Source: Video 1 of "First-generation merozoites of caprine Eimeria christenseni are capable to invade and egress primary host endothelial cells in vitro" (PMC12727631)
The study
The authors infect primary bovine umbilical vein endothelial cells (BUVEC) with sporozoites of E. christenseni (strain GC), follow growth into large macromeronts, and watch the first-generation merozoites (merozoites I) these release from about day 18 after infection.

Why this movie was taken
To follow free, motile merozoites I shortly after release, in the same monolayer where they formed. Label-free greyscale imaging on an inverted microscope with a stage-top incubator; no fluorescent markers. Single panel; the slender bodies are merozoites I, lying among BUVEC. Methods give one image every 75 ms, figure legends 750 ms; playback timing is unsure. No clock or scale bar is visible in the frames supplied. The paper has two movies, one about entry into a host cell and one about exit; the listing assigns this file to entry, but the files may be swapped. Whether glucose was added is not stated.

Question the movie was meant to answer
How do individual merozoites I move relative to the endothelial cells, do any cross into or out of a cell, and do parasite or host cell change visibly?

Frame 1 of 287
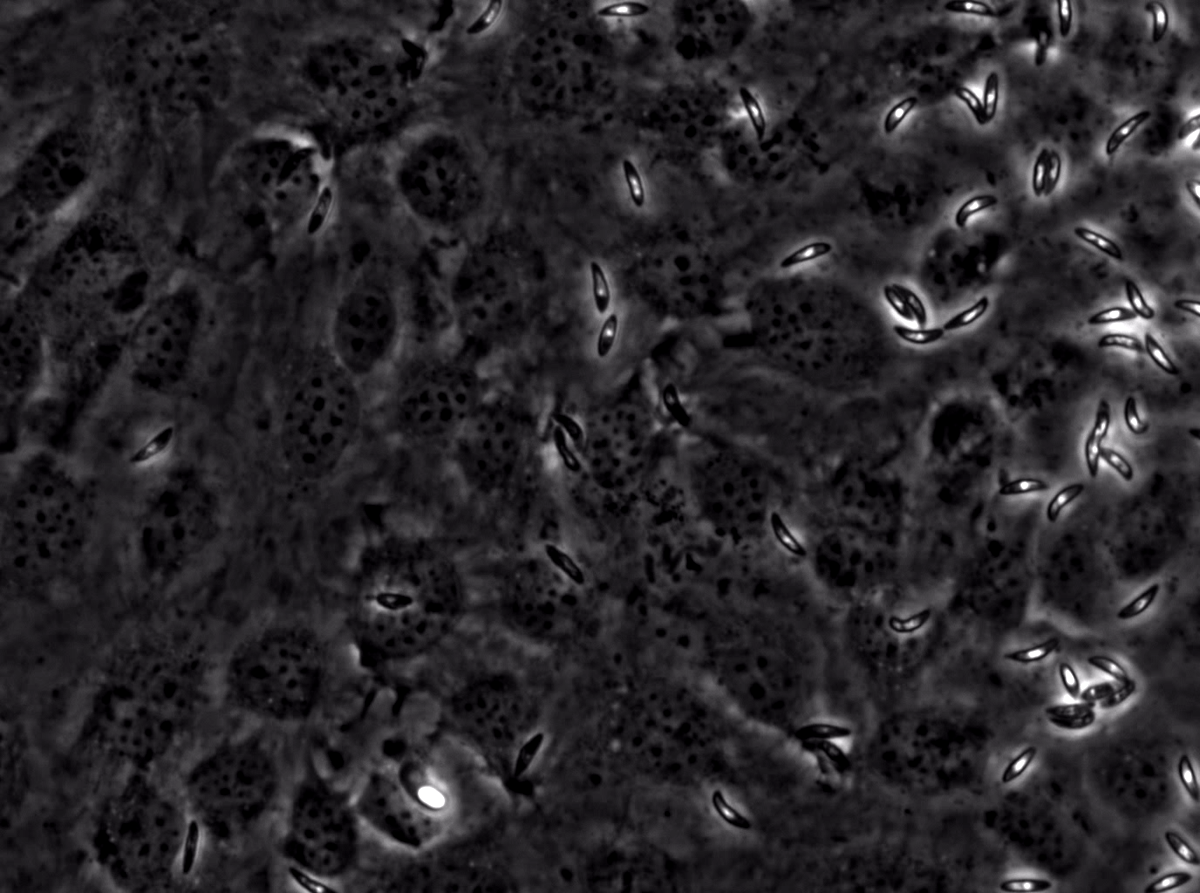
First-generation merozoites of *E. christenseni* lie among the bovine endothelial cells in which their macromeronts grew, and each now needs a new host cell to continue development. As in other apicomplexans, a merozoite probably moves by gliding: actin and myosin beneath its membrane pull surface adhesins rearward, while apical organelles supply proteins for attachment and entry. The movie tests whether these parasites glide over, enter or leave the endothelial cells, and whether either partner changes visibly.

The merozoites look intact, slender and often gently curved, with tapered ends and a refractile spot near mid-body that could be the nuclear region or stored material. They crowd one part of the monolayer, some in pairs or small clusters, perhaps close to a ruptured meront, and thin out elsewhere. The endothelial layer remains largely continuous, with oval, speckled regions that are probably nuclei with several nucleoli.

Many crowded parasites carry strong phase halos, as expected for bodies surrounded by medium. Several sparser ones look darker with weak halos, including one overlapping a nuclear region, so some may already be intracellular. Focal height or lying flat against a cell could give the same contrast, and one frame cannot show movement or crossing.

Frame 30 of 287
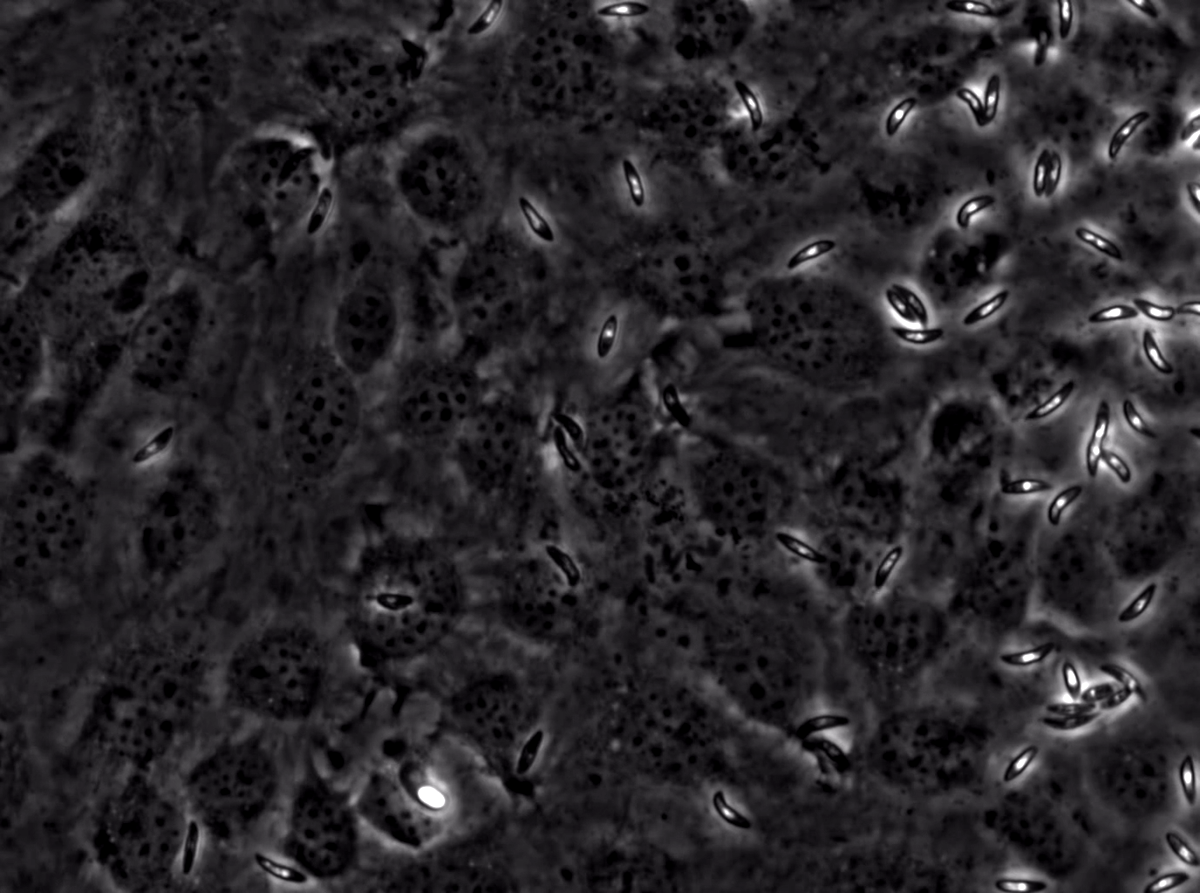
A minority of merozoites are now gliding, while most stay in place, so passive flow cannot explain the movement. One leaves its stationary partner and advances about two body lengths, and another leaves a crowded group and advances about one and a half, each with its long axis roughly along the path. A third starts sharply curved over a speckled endothelial nucleus, opens out as it swings from crosswise to upright, and leaves the nucleus by just over a body length. These tracks suit a curved but flexible body driven by surface adhesins pulled rearward, with brief grip on the host surface. Static parasites may be resting, firmly attached or already intracellular; the dark one over another nucleus has not moved.

The parasite leaving the nucleus unbends as a whole and shows no travelling constriction, the usual sign of squeezing through an entry junction. It could be gliding over the cell or moving within it, and its slightly brighter halo afterwards does not prove exit. No entry or exit is demonstrated, and the endothelial cells show no clear retraction or lysis.

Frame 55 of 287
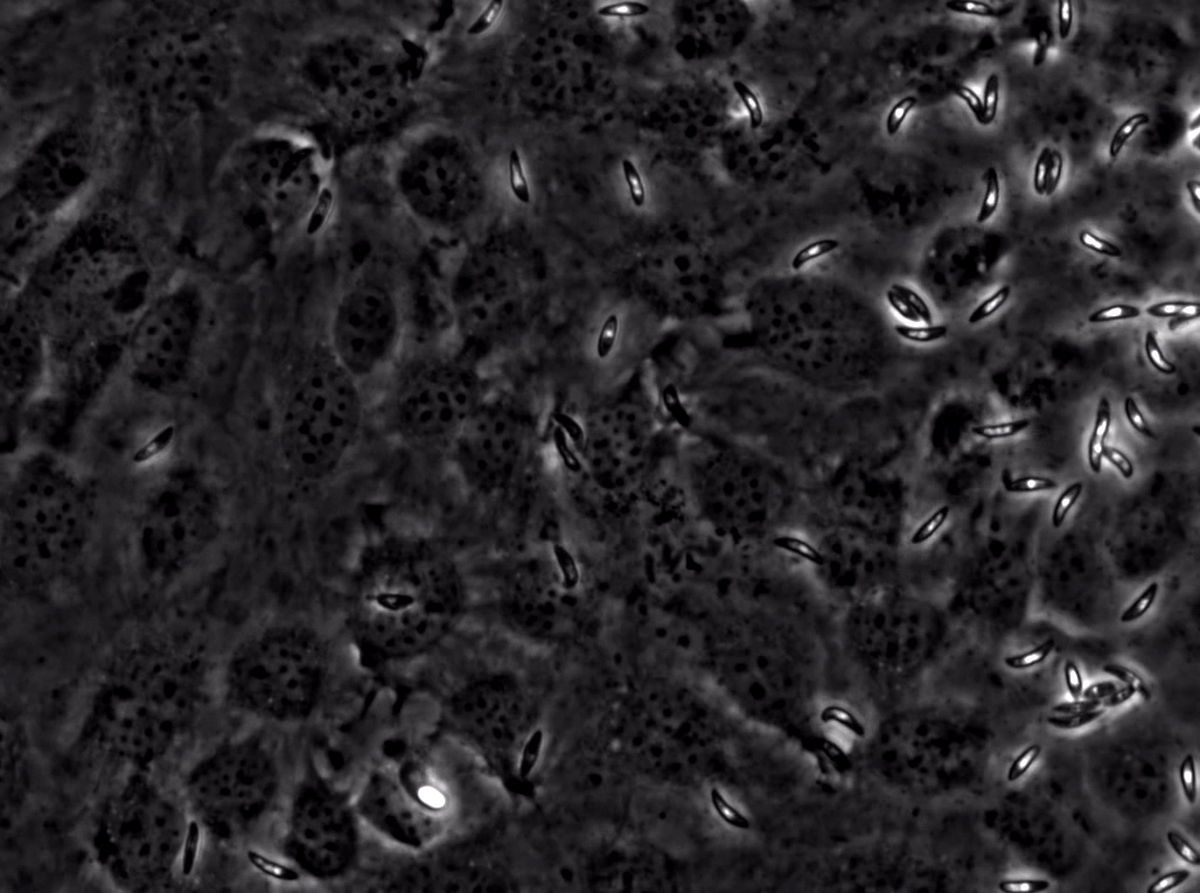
Gliding stays intermittent, and some active merozoites now turn and flex almost on the spot while others travel. The one beside the dark nucleus swings crosswise, bends sharply toward one end, then straightens and leaves upright, with a net gain of less than half a body length. One end may have stayed attached while the motor pulled the rest, bending the flexible cell until the grip let go. The bend does not travel along the body, so it does not look like squeezing through an entry junction.

Two others glide about a body length early in the interval, then slow or stop, as if adhesion is gained and lost in bouts. The one that left the crowded group keeps gliding for more than a body length, until its tip reaches a dark rounded host structure and partly overlaps its edge. That could be probing or passage above it, as its full outline remains visible. The merozoite over a nucleus has not moved, and the endothelial layer stays intact, with no crossing shown.

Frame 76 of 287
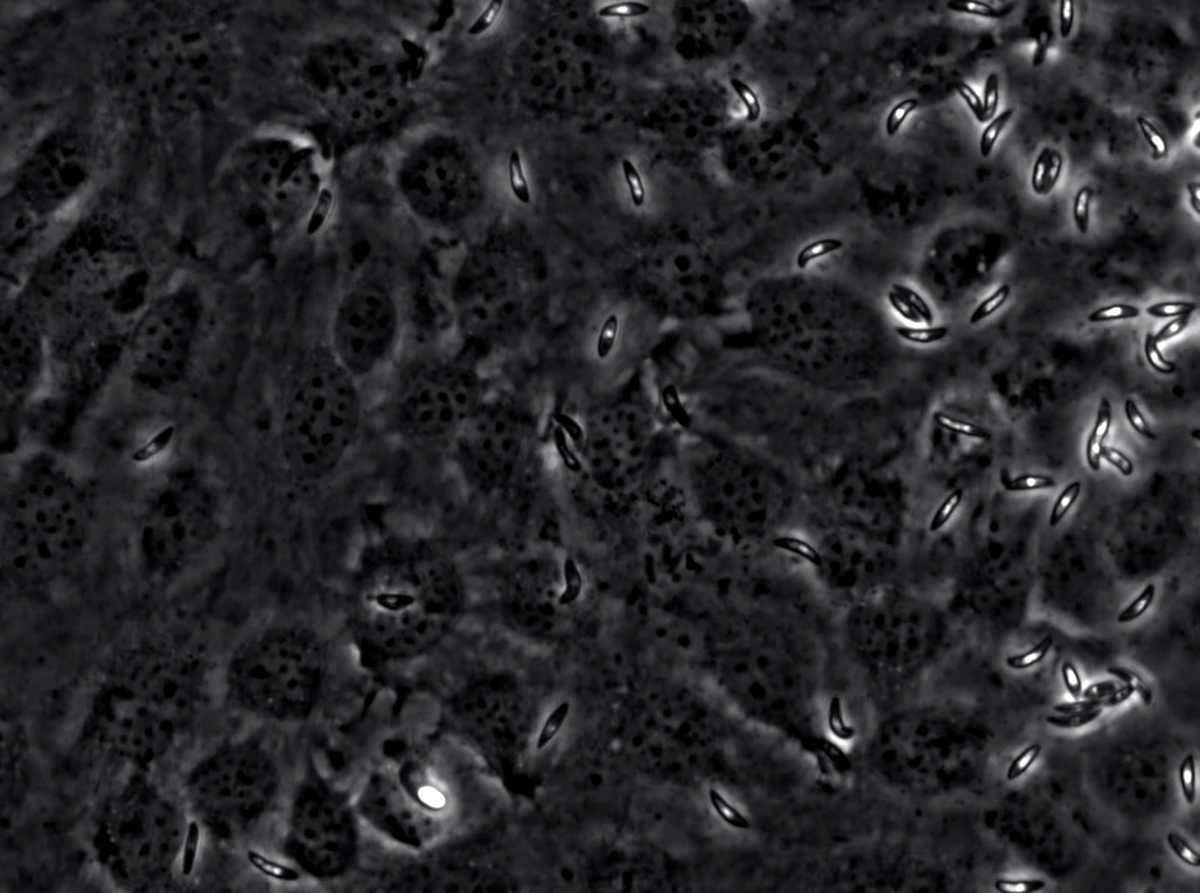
The merozoites keep gliding in bouts, and several now steer by flexing and pivoting. Near the crowded group, one swings through roughly a right angle while gaining little ground; another bends, straightens upright and creeps less than a body length. A third glides steadily for about a body length, ending beside a stationary pair. Probably the motor keeps pulling while one patch of the body holds, so uneven adhesion turns the parasite. Beside a dark host process, a curved merozoite likewise hooks and pivots about a fixed end.

The merozoite at the rounded host structure barely advances at first, then pushes tip-first across it. Its bright outline stays complete and shows no constriction, which favours gliding over the structure, though a shallow intracellular path is not excluded. The dark patch beneath looks less distinct, perhaps masked by the parasite's halo. The merozoite over the nucleus remains still, and the endothelial layer shows no clear damage.

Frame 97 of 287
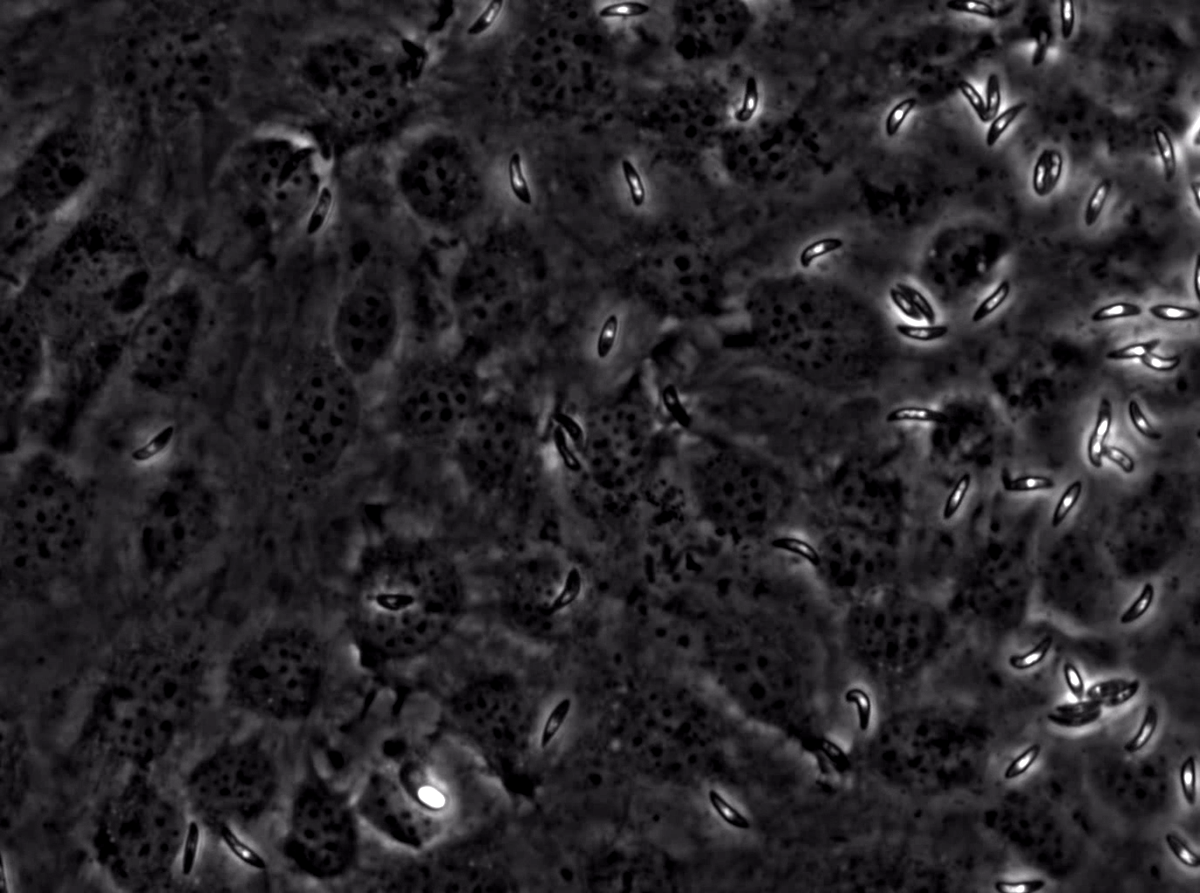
Gliding continues in bouts, and several merozoites now break away from whatever was holding them. The one beside the dark host process leads with its hooked end, swings through crosswise and comes round nearly half a turn, now clear of the process. Its bend keeps turning the same way, so the "fixed end" I described earlier was at most brief; this looks more like a tight U-turn, probably with motor pull steered by a flexed front. Another merozoite wraps round the edge of a cluster, then peels off and straightens.

The merozoite on the rounded host structure slides off by about a body length, faster at first, until only one end touches the edge. The dark patch beneath is distinct again, which supports masking by the parasite's halo. Its outline stays whole, without a clear travelling constriction, so gliding across remains likelier than exit, though a shallow exit cannot be excluded. The merozoite over the nucleus stays still, and the endothelial cells show no obvious damage.

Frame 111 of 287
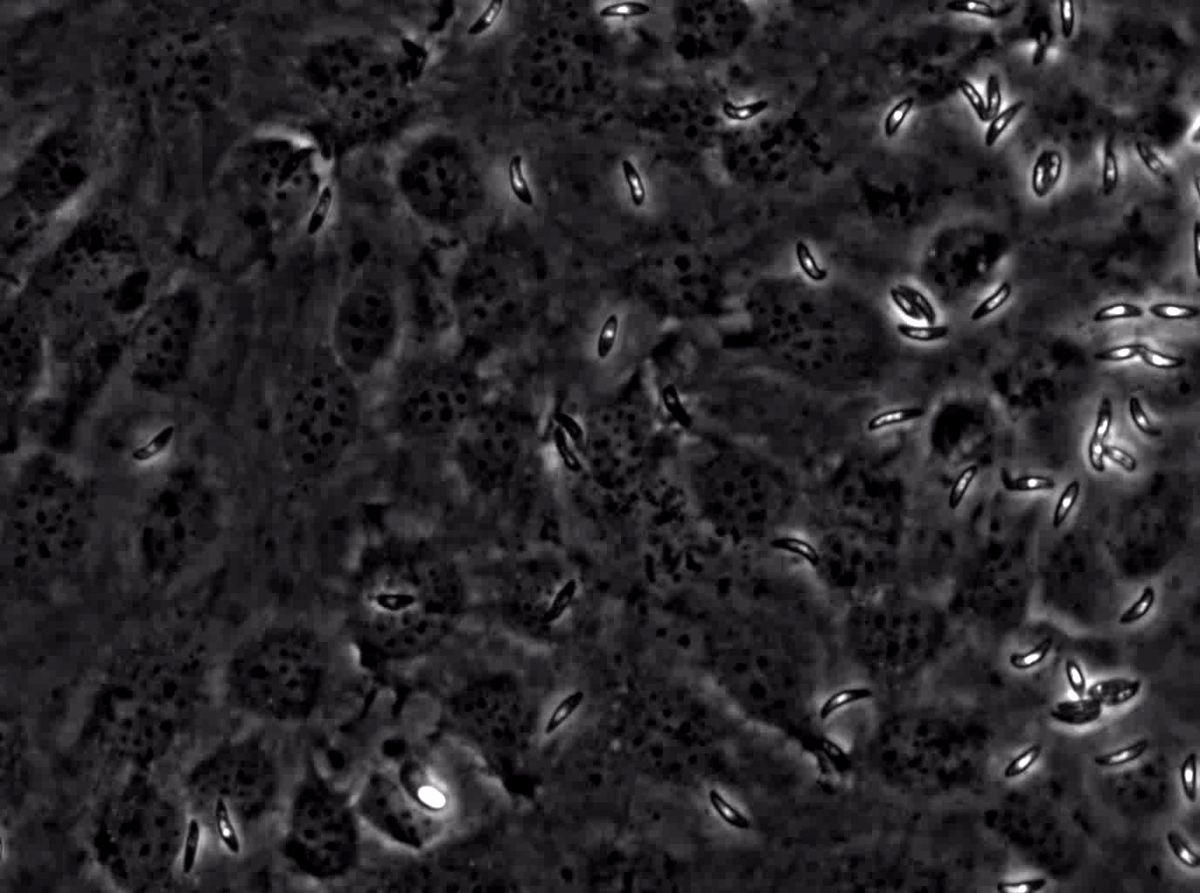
Gliding now goes mostly into reorientation: several merozoites swing through large angles while gaining less than a body length. The one left of the triplet beside an endothelial nucleus turns steadily through about a right angle, almost on the spot, keeping its gentle curve. Others turn the opposite way while near neighbours stay still, so a shared current cannot explain it. Probably the motor pulls on a curved body whose grip is uneven, changing heading before the next run.

The hooked merozoite near the dark host process keeps turning the same way as before, then opens into a shallow arc, so its sharp bend was reversible flexing. In the crowded area, one parasite moves forward by nearly a body length.

The merozoite at the rounded host structure creeps clear, leaving a gap of roughly a third of a body length. Its outline stays complete and the structure persists, again favouring passage over it, though exit is not excluded. The merozoite over the nucleus has not moved, and the monolayer shows no visible damage.

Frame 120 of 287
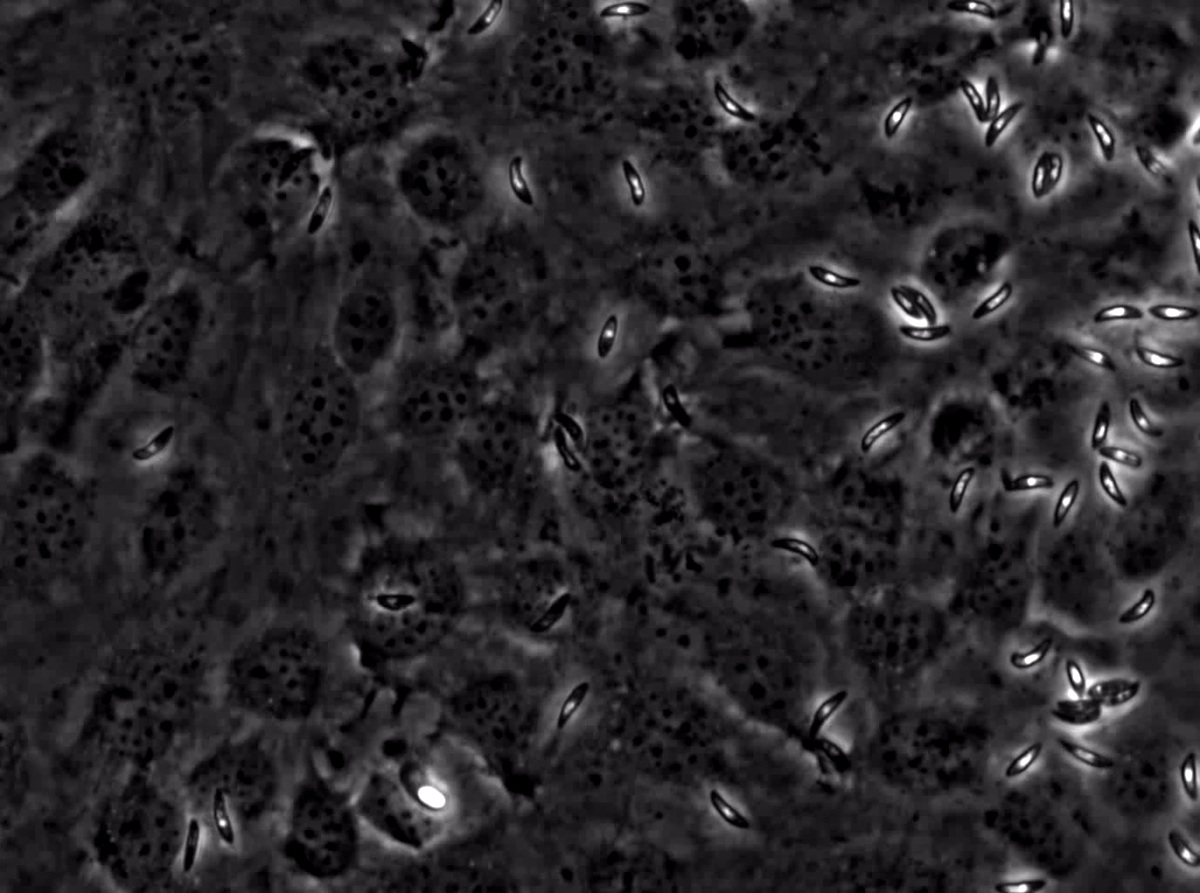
Merozoites keep separating from their neighbours, and short glides are again coupled to turning. Two break contact in the crowded area: one leaves its end-to-end partner, mostly late in the interval, and another slides out of a small cluster, each gaining roughly half a body length or more while their neighbours hardly move. This independence again points to each parasite's own motor and to adhesion released cell by cell, perhaps as surface adhesins are shed or cleaved.

The formerly hooked merozoite steepens and slides until one end meets the dark host process. It could be probing for an attachment site, but no constriction or loss of outline suggests entry. The parasite that left the rounded host structure pivots further away, widening the gap, and the structure persists. A weak-halo merozoite at another nuclear region shifts about a third of a body length along its axis, so low contrast does not mean immobility, nor does it prove an intracellular position. The one over a nucleus stays still, and the monolayer looks unchanged.

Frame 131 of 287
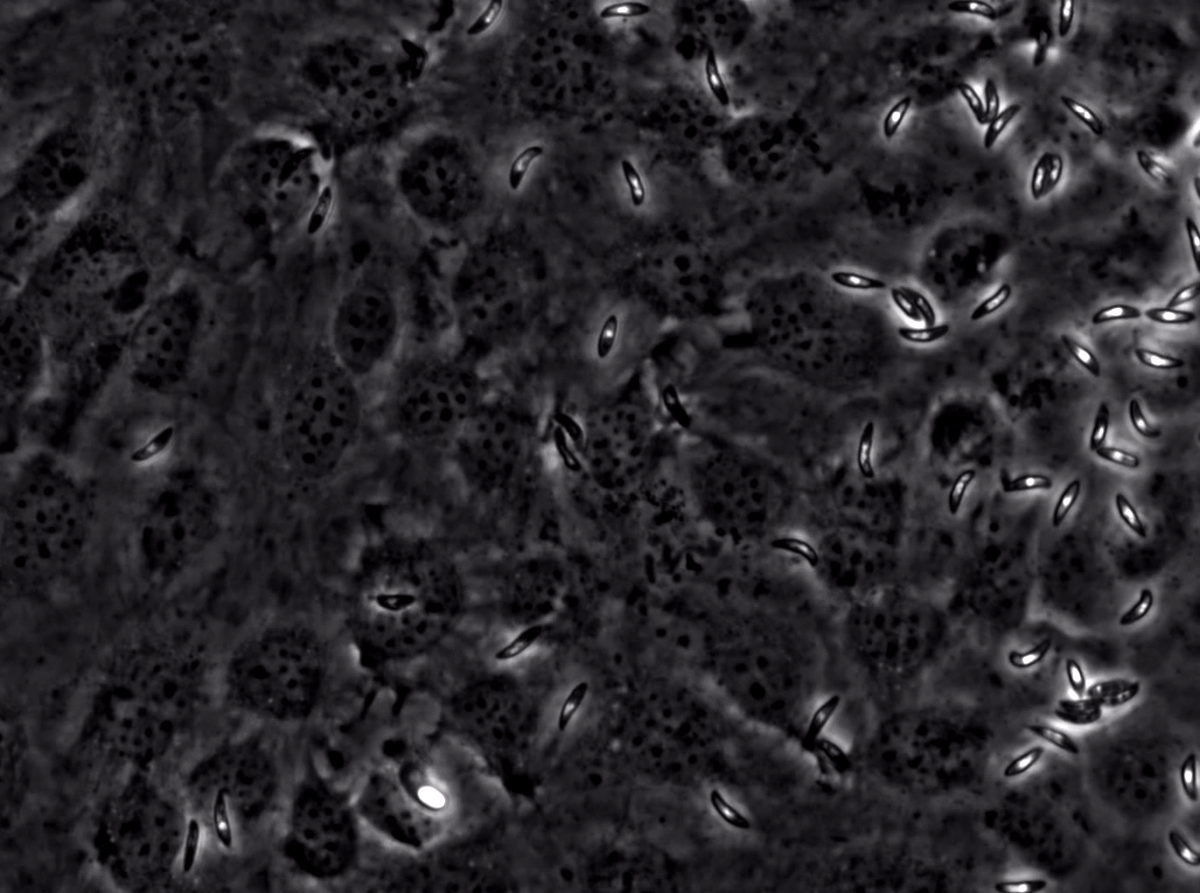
Gliding remains asynchronous, but the most informative merozoite is the weak-halo one at a nuclear region. It slides along its long axis by about one body length, leaves the nuclear area and becomes strongly refractile. As its rear passes the nuclear margin, around frame 125, a small bright streak appears there in the host cell and is already fading by frame 131. The parasite may have pressed on the surface or come up from beneath it, leaving a brief dent or opening. Leaving a dark, thick region would also brighten it, and no clear constriction travels along its body, so this is a possible exit, not a demonstrated one.

A second merozoite leaves the margin of another speckled nucleus. It straightens and glides about a body length until its tip reaches the next nucleus, and a bright host patch remains where it had lain; a similar patch was already there while it was still. Near the crowded group, one glides up to a stationary pair while another leaves a cluster, so encounters and separations occur together, as expected from independent motors and local adhesion. The dark merozoite over the other nucleus stays still, and the monolayer shows no lysis or retraction.

